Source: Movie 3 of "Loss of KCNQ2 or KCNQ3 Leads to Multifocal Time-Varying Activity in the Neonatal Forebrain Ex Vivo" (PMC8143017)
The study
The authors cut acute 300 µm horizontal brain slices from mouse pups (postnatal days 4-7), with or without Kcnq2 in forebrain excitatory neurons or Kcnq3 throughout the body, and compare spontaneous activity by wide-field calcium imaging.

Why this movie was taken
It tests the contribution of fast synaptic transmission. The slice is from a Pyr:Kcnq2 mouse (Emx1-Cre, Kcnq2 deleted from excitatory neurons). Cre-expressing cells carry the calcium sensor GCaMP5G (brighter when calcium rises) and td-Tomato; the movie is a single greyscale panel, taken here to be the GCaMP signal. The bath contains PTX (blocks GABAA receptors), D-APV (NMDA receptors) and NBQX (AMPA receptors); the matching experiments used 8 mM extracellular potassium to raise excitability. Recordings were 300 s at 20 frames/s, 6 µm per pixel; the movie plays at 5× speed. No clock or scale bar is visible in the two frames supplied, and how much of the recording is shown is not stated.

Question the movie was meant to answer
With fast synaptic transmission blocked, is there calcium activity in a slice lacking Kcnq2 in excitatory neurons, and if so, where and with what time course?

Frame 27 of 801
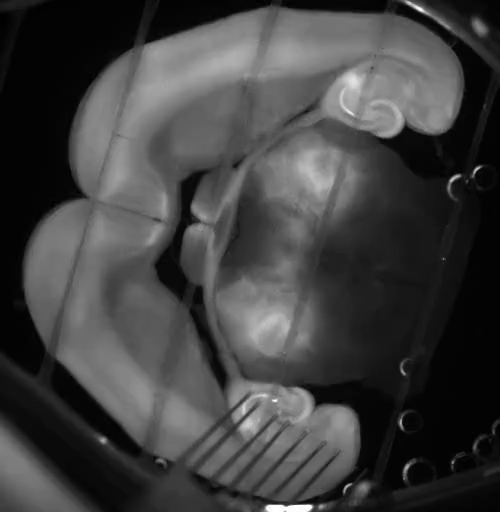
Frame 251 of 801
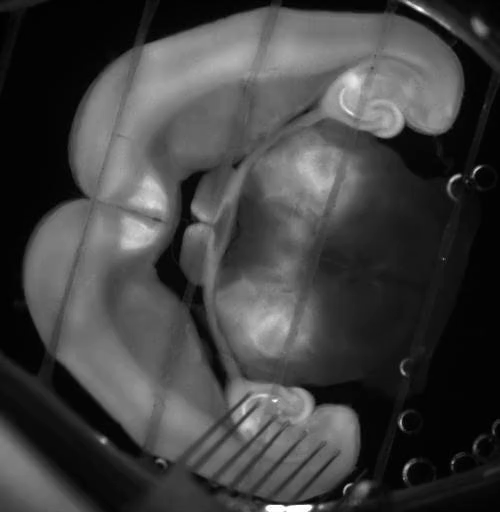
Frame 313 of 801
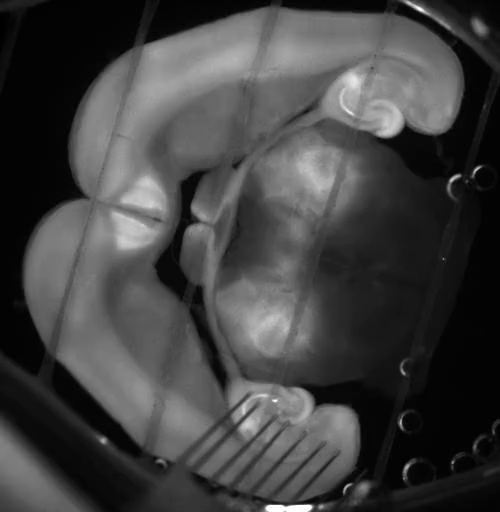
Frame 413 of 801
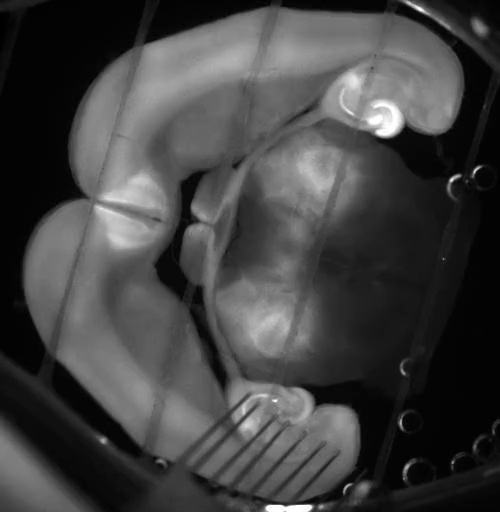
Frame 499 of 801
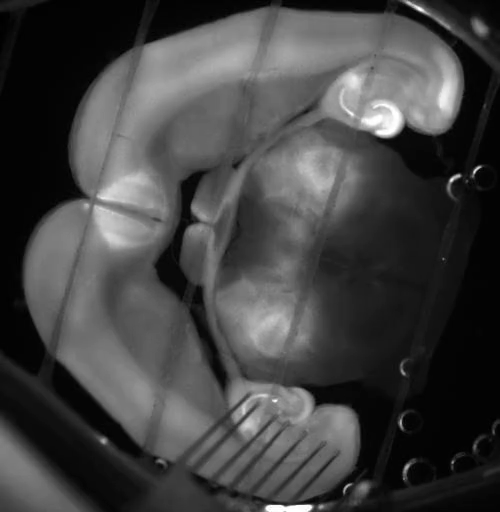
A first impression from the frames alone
Near mirror-image slow activity bands creep along both sides of the fissure with AMPA, NMDA and GABAA receptors blocked. Seen: both sides brighten just in front of the callosum by about frame 27. They widen into matching wedges and reach the front of the fissure around frames 413-479, while the callosal end dims. Established: block of these receptors removes the ordinary fast route for cortical waves and for callosal relay. Inference: matched pace across a physical gap suggests that a mirrored gradient of intrinsic excitability, or a local ionic or gap-junction process on each side, sets the speed. A shared bath change could also recruit both sides in order of threshold, so this need not be true propagation. The steady, bilateral creep is the clearest unusual process here.

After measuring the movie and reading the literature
Paired slow midline waves with fast synapses blocked
In one newborn mouse brain slice lacking Kcnq2 in excitatory neurons, slow bands of raised calcium crept forward on both sides of the midline with the main fast synapses blocked, keeping close together at first and then falling well out of step, and a similar pair was seen in the same slice in the movie made without those blockers.

Two limits come first. Everything here rests on two events in one slice, and in the movie under review the waves are already rising in frame 1, so their start is not on film. The tests that would separate a travelling wave from a gradient (cuts, DC and potassium recording, more slices) cannot be run from movies.

What is seen is real. With AMPA, NMDA and GABAA receptors blocked, calcium rises in two bands beside the genu and advances along both sides of the fissure. There is no drift, and arrival time increases steadily at five of five thresholds on both sides.

The mirror image is only partial. The sides stay within 18 frames of each other for a little over half the fissure. The lower front then slows and trails by 156 frames near the tip; only its strip next to the fissure arrives with the upper side. Matched pace, the premise of the first reader's inference, therefore fails. Ripples are shared between neighbouring strips on one side, not over longer distances, and in one of five strips across the fissure, so weak cross-coupling is not excluded.

Movie 2, the same slice without the listed blockers, shows the pair again at the same place, and there the start is on film. The sides begin close together, but which one leads depends on the band measured. No activity is visible in the callosal tissue between them. The blockers do not create the pairing. Control and Kcnq3-null movies lack it, in other slices and without blockers.

A shared bath change is unlikely: none of six other matched regions activates on both sides in Movie 3, although the lower ones were active in Movie 2. A fixed excitability gradient remains a live rival because recruitment order is nearly the same in both events; the different advance rates argue against a rigid one.

The paper reports persistent slow waves under block, their loss in TTX and their absence in controls, and suggests potassium diffusion without measuring it. In the parts I read it does not compare hemispheres. Its published speed is at least about ten times that of this front, though the scale of the clip is inferred.

Bilateral slow waves after Kcnq2 loss are already known: an opened paper says most spreading depolarizations in Kcnq2 knockouts were bilateral. What is left as new is the pairing in an isolated neonatal slice under synaptic block, in a single slice. Cause and any link between the sides are untested.

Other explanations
1. Fixed gradient of excitability recruiting strips in turn, without propagation (about 25%). For: order is nearly identical in 2 of 2 events, and the lower side is slower in both. Against: over the same 14-46 px, advance differs between events at three of three thresholds (upper 0.147-0.153 px/frame in Movie 3, 0.257-0.276 in Movie 2; lower 0.121-0.133 and 0.180-0.245). A gradient driven at a different rate, or drug effects, could also do this. Not excluded.
2. Coupling between the sides at the start, through callosal axons or midline tissue (about 10%; may coexist with the best explanation). For: close starts in the one event filmed from onset. Against: callosal tissue between the foci stays at 0.004 up to frame 877 in Movie 2 while both foci reach about 0.26, and the fissure-floor strip is 0.025 or less; no visible bridge. The callosum may carry little sensor, and axons could carry a signal invisibly.
3. Chance coincidence of two excitable foci (about 5%). Only one start is on film. In that movie other matched regions were not synchronous (frontal pole 937 against 1084), so close starts are not the rule, but one event gives no test.
4. Shared bath change (about 4%). Against: in Movie 3 dentate, CA and entorhinal cortex activate on the upper side only, 0 of 6 other matched regions on both sides; the lower ones were active in Movie 2 (0.19 to 0.61), so they were not dead. A region-specific threshold could still differ by side.
5. Optical artefact, drift or scatter (1%): excluded for the fronts by; scatter may add to cross-side ripple correlation.

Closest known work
NEAREST OPENED: PMC10445687. It states that in Kcnq2 conditional knockouts most spreading depolarizations were bilateral, citing Aiba & Noebels 2021 (Brain, 'Kcnq2/Kv7.2 controls the threshold and bi-hemispheric symmetry of cortical spreading depolarization'), which I did not open and could not find in PubMed Central. Same: gene and slow bilateral waves. Differs: seizure-linked there, contrasted with a whole-animal model, not a neonatal slice with fast synapses blocked.
PMC8143017 (source, opened): same slices and drugs, no bilateral analysis seen.
PMC4773155 (opened): cingulate slices with GABAA block; callosal crossing after 30-40 ms and 26-73 mm/s. Paired, but over a thousand times faster.
PMC5784157 (opened): hippocampal slow wave insensitive to NMDA block, about 10 mm/s; quotes potassium-linked waves at 0.18-0.84 mm/s, also faster than this front.
PMC8797236 (opening of abstract only): ictal fronts at about 1 mm/s or less.
LEFT AS NEW: the midline pair in an isolated neonatal slice under block, with early closeness and later divergence; n = 1 slice.

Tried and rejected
Matched pace: rejected, lag reaches 156 frames. Shared start in Movie 3: cannot be tested, the clip opens after onset. Upper side leads at the start: rejected, sign changes with the band measured (-24 to +48 frames at 5-10%). Visible bridge through callosum: not found. Side-to-side ripple locking: 1 of 5 strips, uncorrected; the same test gives 8 of 8 for neighbouring strips on one side, though neighbours also share scattered light. Ripple sharing over a whole side: rejected, only 1 of 4 distant pairs. Linear advance: holds for upper (16 against 53), not lower (32 against 4). Absolute speed: not fixed; control CA3 events in Movie 1 (11-17 per 1000 frames, half-width about 14 frames, against 0.26 per s and 1.4 s in the paper) favour 0.05-0.1 s per frame and disfavour 0.2 s. Slowing under block (upper 0.147-0.153 against 0.257-0.276 px/frame): one event each, and the paper finds no blocker effect in 20 and 18 hemispheres, so not claimed.

